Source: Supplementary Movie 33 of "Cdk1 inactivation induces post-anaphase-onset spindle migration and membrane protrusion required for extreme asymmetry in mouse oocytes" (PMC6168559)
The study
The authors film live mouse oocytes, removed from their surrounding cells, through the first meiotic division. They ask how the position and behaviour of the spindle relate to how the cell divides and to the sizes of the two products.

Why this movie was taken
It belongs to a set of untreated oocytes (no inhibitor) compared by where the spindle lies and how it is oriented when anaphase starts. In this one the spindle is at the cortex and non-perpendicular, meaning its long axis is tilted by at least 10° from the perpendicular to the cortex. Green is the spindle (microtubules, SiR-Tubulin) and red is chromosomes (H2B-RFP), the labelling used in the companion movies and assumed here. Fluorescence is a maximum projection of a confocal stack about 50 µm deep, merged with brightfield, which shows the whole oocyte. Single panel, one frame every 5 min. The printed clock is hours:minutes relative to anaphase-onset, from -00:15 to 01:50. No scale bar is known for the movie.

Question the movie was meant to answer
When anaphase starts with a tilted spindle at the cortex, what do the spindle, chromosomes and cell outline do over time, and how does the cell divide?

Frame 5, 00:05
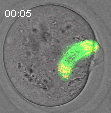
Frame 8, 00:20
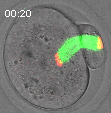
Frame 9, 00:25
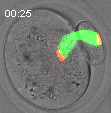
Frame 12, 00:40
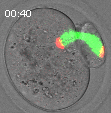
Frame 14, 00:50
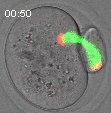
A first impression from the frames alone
The half-spindles exchange length across an almost fixed waist, as if the curved spindle threads through the ring. Frames: the egg-side plate approaches the border while the polar-body plate moves away. The inner half loses about a quarter of its length, the outer half gains a similar amount, and both turn with their bend preserved. Inference: the spindle slides outward through the cytokinetic ring. This would move the division site relative to the midzone after furrowing and help clear polar-body chromosomes from the division plane. Unequal microtubule loss and growth would look alike.

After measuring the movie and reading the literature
Bent egg spindle swings around the division ring
In one mouse egg (1 of 1 tilted-spindle protruding eggs examined), the bent spindle swings by about 60 degrees about the closing ring while its egg side shortens and its polar-body side lengthens; whether material slides through the ring is untested.

The first reader saw the spindle's egg side shorten and its polar-body side lengthen across a nearly fixed waist, with the bend kept, and suggested that the spindle threads outward through the ring. That cause cannot be tested here: there is no tubulin or midzone mark, green is saturated, and the bright band at the waist is clipping over the dark membrane line. All counts below are one oocyte.

The length change is real but smaller to the waist than stated. In frames 9-12 the egg half goes from 24.3 to 21.6 px and the polar-body half from 19.4 to 26.1, while the total rises from 43.8 to 47.7. Over frames 8-14 the halves go from 27.2 to 20.6 and 17.8 to 27.7. The brightfield membrane line gives a larger change, 25.0 to 18.5 and 18.8 to 29.2 in frames 9-12, with an uncertain offset from the ring. Later the egg half shrinks alone, probably as the old spindle is taken apart.

The larger motion is a swing. Both halves turn the same way by 29 deg in frames 9-12 and by 57-62 deg in frames 8-15. The bend first grows (44 to 65 deg, frames 8-10), then stays at 54-65 to frame 14, and the halves do not turn in perfect step. Seen from the waist, the outer plate moves 12.5 px across its axis and 2.6 along it, and the inner plate ends well off the earlier centreline, which simple threading along the spindle's own curve would not give. But the inner plate moves 8.7 px along its axis and 9.4 across, so some sliding remains open. The polar-body border turns in the same sense, though unsteadily, and whole-egg rotation is only weakly tested. A projection effect is not excluded.

Neither of 2 measured perpendicular-spindle movies repeats the exchange: in Movie 3 the inner half holds near 15-16 px then declines while the outer rises and falls, and in Movie 30 the inner half shortens while the outer half breaks up. Movie 31 could not be measured reliably, and no second tilted, protruding oocyte was available.

The paper shows this oocyte in Fig. 8f to 00:35 and reports furrowing halfway along the spindle (Supplementary Fig. 9), which fits the near-equal halves at frames 10-11. The swing and later departure from the middle are not described in the text read. Mid-midzone ingression, meiotic midbody asymmetry and meiosis II spindle rotation (abstract) are known. I score this as one unremarked case of a known kind.

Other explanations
1. Outward sliding of the spindle by several pixels during the swing (about 25%). For: near-constant total length, opposite length changes, inner plate 8.7 px along its axis in frames 9-12. Against: outer plate moves across its axis. Deciding test (marked tubulin) cannot be run; green is saturated. 
2. Out-of-plane tilt in a maximum projection (about 15%). For: a fall from 27 to 20.5 px needs only about 40 deg of tilt. Against: total stays nearly constant and the polar-body outline stays in view. Cannot be excluded without the stack. 
3. Ring shifting egg-ward along the spindle, or furrow centring from an off-centre start (about 10%). For: frame 8 is off-centre (27.2 and 17.8) and equality comes near frames 10-11. Against: it passes equality to about 20 and 28, and both plates move in the image. 
4. Segmentation or clipping artefact: rejected for plate motion, seen in the red channel and by eye; it does explain the bright waist band.

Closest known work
Nearest opened: PMC6168559 (source, opened in passages): same oocyte; migration carries half of the spindle out and the furrow falls at mid-spindle. Left as new: the measured swing after furrowing and the later departure from the middle, in one oocyte. 
PMC7341875 (opened in passages): same topic; ingression coincides closely with the geometrical middle of the midzone. No later departure in the passages read. 
PMC10654508 (opened in passages): mouse meiosis I midbody is asymmetric between egg and polar body (ball and socket; MKLP1 cap toward the polar body); microtubules more abundant on the egg side, EB3 speeds similar. Same: telophase asymmetry at the waist. Differs: no length exchange or swing in the passages read. 
PMC8448345 (abstract only): spindle rotation in meiosis II after activation, needed for ring closure. Differs: meiosis II, parallel to perpendicular. 
PMC10775986 (abstract only): C. elegans oocyte work on crosslinkers that prevent meiotic spindle bending. Differs: organism and condition.

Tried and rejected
Single-threshold waist finding jumped between positions (for example frame 7 and frame 11), so four thresholds were averaged and the brightfield border was added; the frame 7 waist stays unreliable. Green texture or the bright band as a fiducial: rejected, saturated and tied to brightfield. Whole-egg rotation from texture: a synthetic 10 deg rotation was recovered exactly (r 0.96), but real frames gave r 0.10-0.42, with interior shifts from -15 to +10 deg per step and peripheral shifts from -9 to +6, so this is only weak evidence. Movie 31 waist unstable (upper half 14.7-24.1 px), not used as a negative control. In Movie 30 the outer plate moves about inside the polar body as its spindle half breaks up, so its outer lengths are not comparable.

